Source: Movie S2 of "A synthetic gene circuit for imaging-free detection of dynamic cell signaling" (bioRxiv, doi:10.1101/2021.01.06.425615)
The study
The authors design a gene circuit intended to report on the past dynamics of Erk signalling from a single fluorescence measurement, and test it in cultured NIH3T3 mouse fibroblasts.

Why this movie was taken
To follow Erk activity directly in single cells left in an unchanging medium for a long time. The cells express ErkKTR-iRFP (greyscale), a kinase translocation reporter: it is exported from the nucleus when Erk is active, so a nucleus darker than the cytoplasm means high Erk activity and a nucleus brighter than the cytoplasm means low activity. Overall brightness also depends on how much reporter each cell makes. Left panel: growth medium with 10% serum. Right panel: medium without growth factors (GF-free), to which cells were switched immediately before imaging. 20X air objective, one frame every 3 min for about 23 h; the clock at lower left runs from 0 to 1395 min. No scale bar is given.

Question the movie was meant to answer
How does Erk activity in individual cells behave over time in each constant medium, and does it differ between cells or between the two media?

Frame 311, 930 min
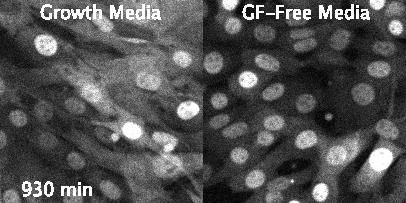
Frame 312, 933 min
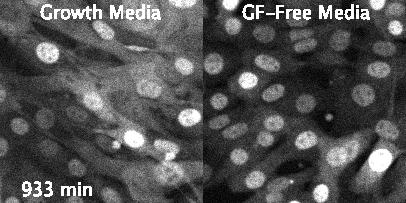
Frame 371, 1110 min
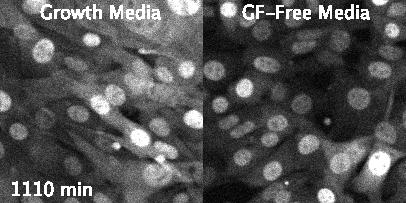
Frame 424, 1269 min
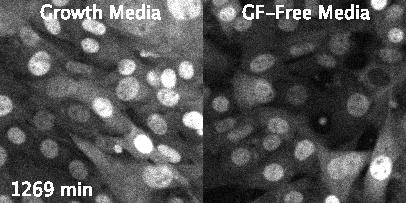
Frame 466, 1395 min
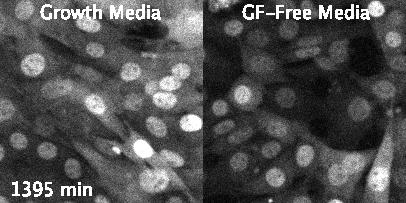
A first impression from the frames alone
Near-synchronous, spatially restricted Erk activation about 19.5 h after growth-factor removal. After many hours of mostly loaded nuclei, several adjacent cells export ErkKTR within about 9 min (1179-1188 min), while nuclei among and beyond them stay loaded and sharp. That argues against a focus artefact or a field-wide disturbance, and the serum field shows no matching event. Independent random pulses in a population this quiet should rarely coincide in neighbours. Inference: a local diffusible or contact signal, such as shed EGFR ligand or FGF, reaches responsive cells only. Another possibility is that cells become sensitised after long starvation as receptors recover and feedback inhibitors decay, so a small stimulus can fire a group.

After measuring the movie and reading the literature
Starved fibroblasts switch on Erk together
In one filmed field, about 19.6 hours after growth factors were removed, 7 of 28 tracked mouse fibroblast nuclei, loosely grouped on one side, showed Erk switching on within about six minutes while cells between them did not; what triggered them was not tested.

No experiment in this movie tests a cause, and the event was seen once in one cropped field. What follows separates what is seen from that.

Starved fibroblasts here sit for hours with the Erk reporter in the nucleus. At about 19.6 h, 7 of 28 tracked nuclei, on the left and upper left, lose reporter with fitted half-times between 1178 and 1184 min. Two more respond weakly. Nuclei lying between the responders stay loaded. The same measure finds 0 of 28 nuclei in three earlier windows. The reader's observation holds, with a slightly tighter interval and variable durations.

It is not a stage or focus artefact: stage jumps fall elsewhere, contrast and brightness show no step, and the larger jump itself produces 0 of 28 exports. It is not plausibly chance: 7 of 11 late events share one five-frame window, never reached in 20,000 shuffles, against p=0.72 in serum. Counting an adjacent pair once and confining events to the late period still gives p=0.001. Clustering in space is weaker, p=0.008 or 0.015 with the pair counted once, and the responders were chosen after being seen.

I favour a shared local trigger acting on unequally sensitive cells. Two candidate sources are visible and neither is established. A cell in the group condenses about 2.5 h earlier and its remnant fades just before the event. This looks like death, but no nucleus fires at condensation, only 3 of the 7 nearest respond, and onset order does not follow distance. A bright object enters at the left edge at frames 393-394 beside the two earliest responders. Responders lie nearer to it, but only 4 of the 7 nearest respond and onset again does not follow distance; it may be just another activated cell. A disturbance of the whole well acting on sensitive cells is not excluded. Ligand identity and starvation sensitisation are untested.

The paper reports spontaneous pulses after about 12 h and, in the passages read, says nothing of coordination. Supplementary Figure S15b still shows 3 of 12 GF-free cells switching together, at frame 393 if its axis spans the same 466 frames. Figures 1-3 do not show this experiment. Movies S1 and S3 cannot test it.

The nearest known result is ERK waves after spontaneous death in starved MCF10A, with related epithelial work and FGF2 release under apoptotic stress. What is left as new is one synchronous, patchy fibroblast event of unknown cause. The uncropped field left of this panel at frames 385-400 is the cheapest next test.

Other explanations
1. Delayed signal from a dying cell inside the group, about 0.15 as the specific trigger. FOR: the cell at (70,95) condenses at frames 340-345 (1017-1032 min) and fades to near background by frames 390-393, just before the group fires; responders are somewhat nearer (median 57 vs 84 px, one-sided p=0.035). AGAINST: 0 of 28 nuclei fire across the condensation or fading windows; only 3 of the 7 nearest nuclei respond; onset runs, if anything, the wrong way with distance (rho -0.57, p=0.18, n=7). Death is inferred from shape; fading could be loss of focus or engulfment. One condensation, one later event: no repeat.

2. Well-wide disturbance (temperature, evaporation, fluid) acting on a sensitive minority, about 0.2. FOR: 18 of 25 nuclei fail to respond, so sensitivity must differ anyway; clustering is only moderate; the serum panel is another well and cannot exclude it. AGAINST: clustering; no stage or focus step; 0 of 28 nuclei respond at the stage jump.

3. Independent pulses coinciding as pulsing rises late, about 0.03: p=0.001 even under the harshest shuffle. Four other events follow singly at frames about 410-438.

4. Focus or imaging artefact, under 0.02: non-responders stay sharp.

5. Sensitisation after long starvation: compatible with 1, 2 and the best reading; untested.

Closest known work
NEAREST: PMC7498266 (opened): spontaneous cell death in serum-starved MCF10A monolayers is followed by ERK-KTR waves in neighbours (nine examples); oncogene-induced waves there depend on ADAM17/EGFR. Same: starved culture, KTR, neighbour group. Differs: epithelium, repeated, visible wave. Left as new here: one synchronous, patchy event in starved NIH3T3 fibroblasts, cause unknown.

PMC11308913 (opened): apoptosis-induced radial ERK waves in starved MCF10A, MMP/EGFR dependent; collective events also in NRK-52E and MDCK. Epithelia.

PMC9499537 (opened): ERK waves from apoptotic cells in human colon monolayers. Epithelium.

PMC8590049 (opened): apoptotic stress releases FGF2, acting via MEK-ERK on recipients, with some IMR90 and MRC-5 fibroblast data; no live group activation in the passages read.

PMC6220176 (opened): stochastic ERK pulses linked to protrusions, MCF7 cells.

PMC4337632 (abstract only): radial ERK bursts in mouse skin.

Search was limited to open titles and abstracts.

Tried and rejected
- An apparent 11-nucleus cluster at frames 303-306 is a tracking failure at the frame 311 stage jump (about 9.6 px); tests were rerun in jump-free segments, and the position-corrected comparison finds 0 of 28. The first registration clamped large shifts and is not used there.
- A GF-free cluster of 4 at frames 147-150 (p=0.02) was not pursued: a very bright cell moves nearby, so ring contamination is likely but was not proved. If real it would be a smaller second group.
- Serum panel frames 136-308: max 5 in a window, p=0.06, not significant.
- Wave from the condensed cell: onset order does not fit.
- Wave from the edge object: rho 0.39, p=0.38.
- Constant-speed point source: poor fit.
- Right-hand cells at frames 408-441 fire one by one.
- Floating dot (123,121) and remnant (71,94) excluded as non-cells.

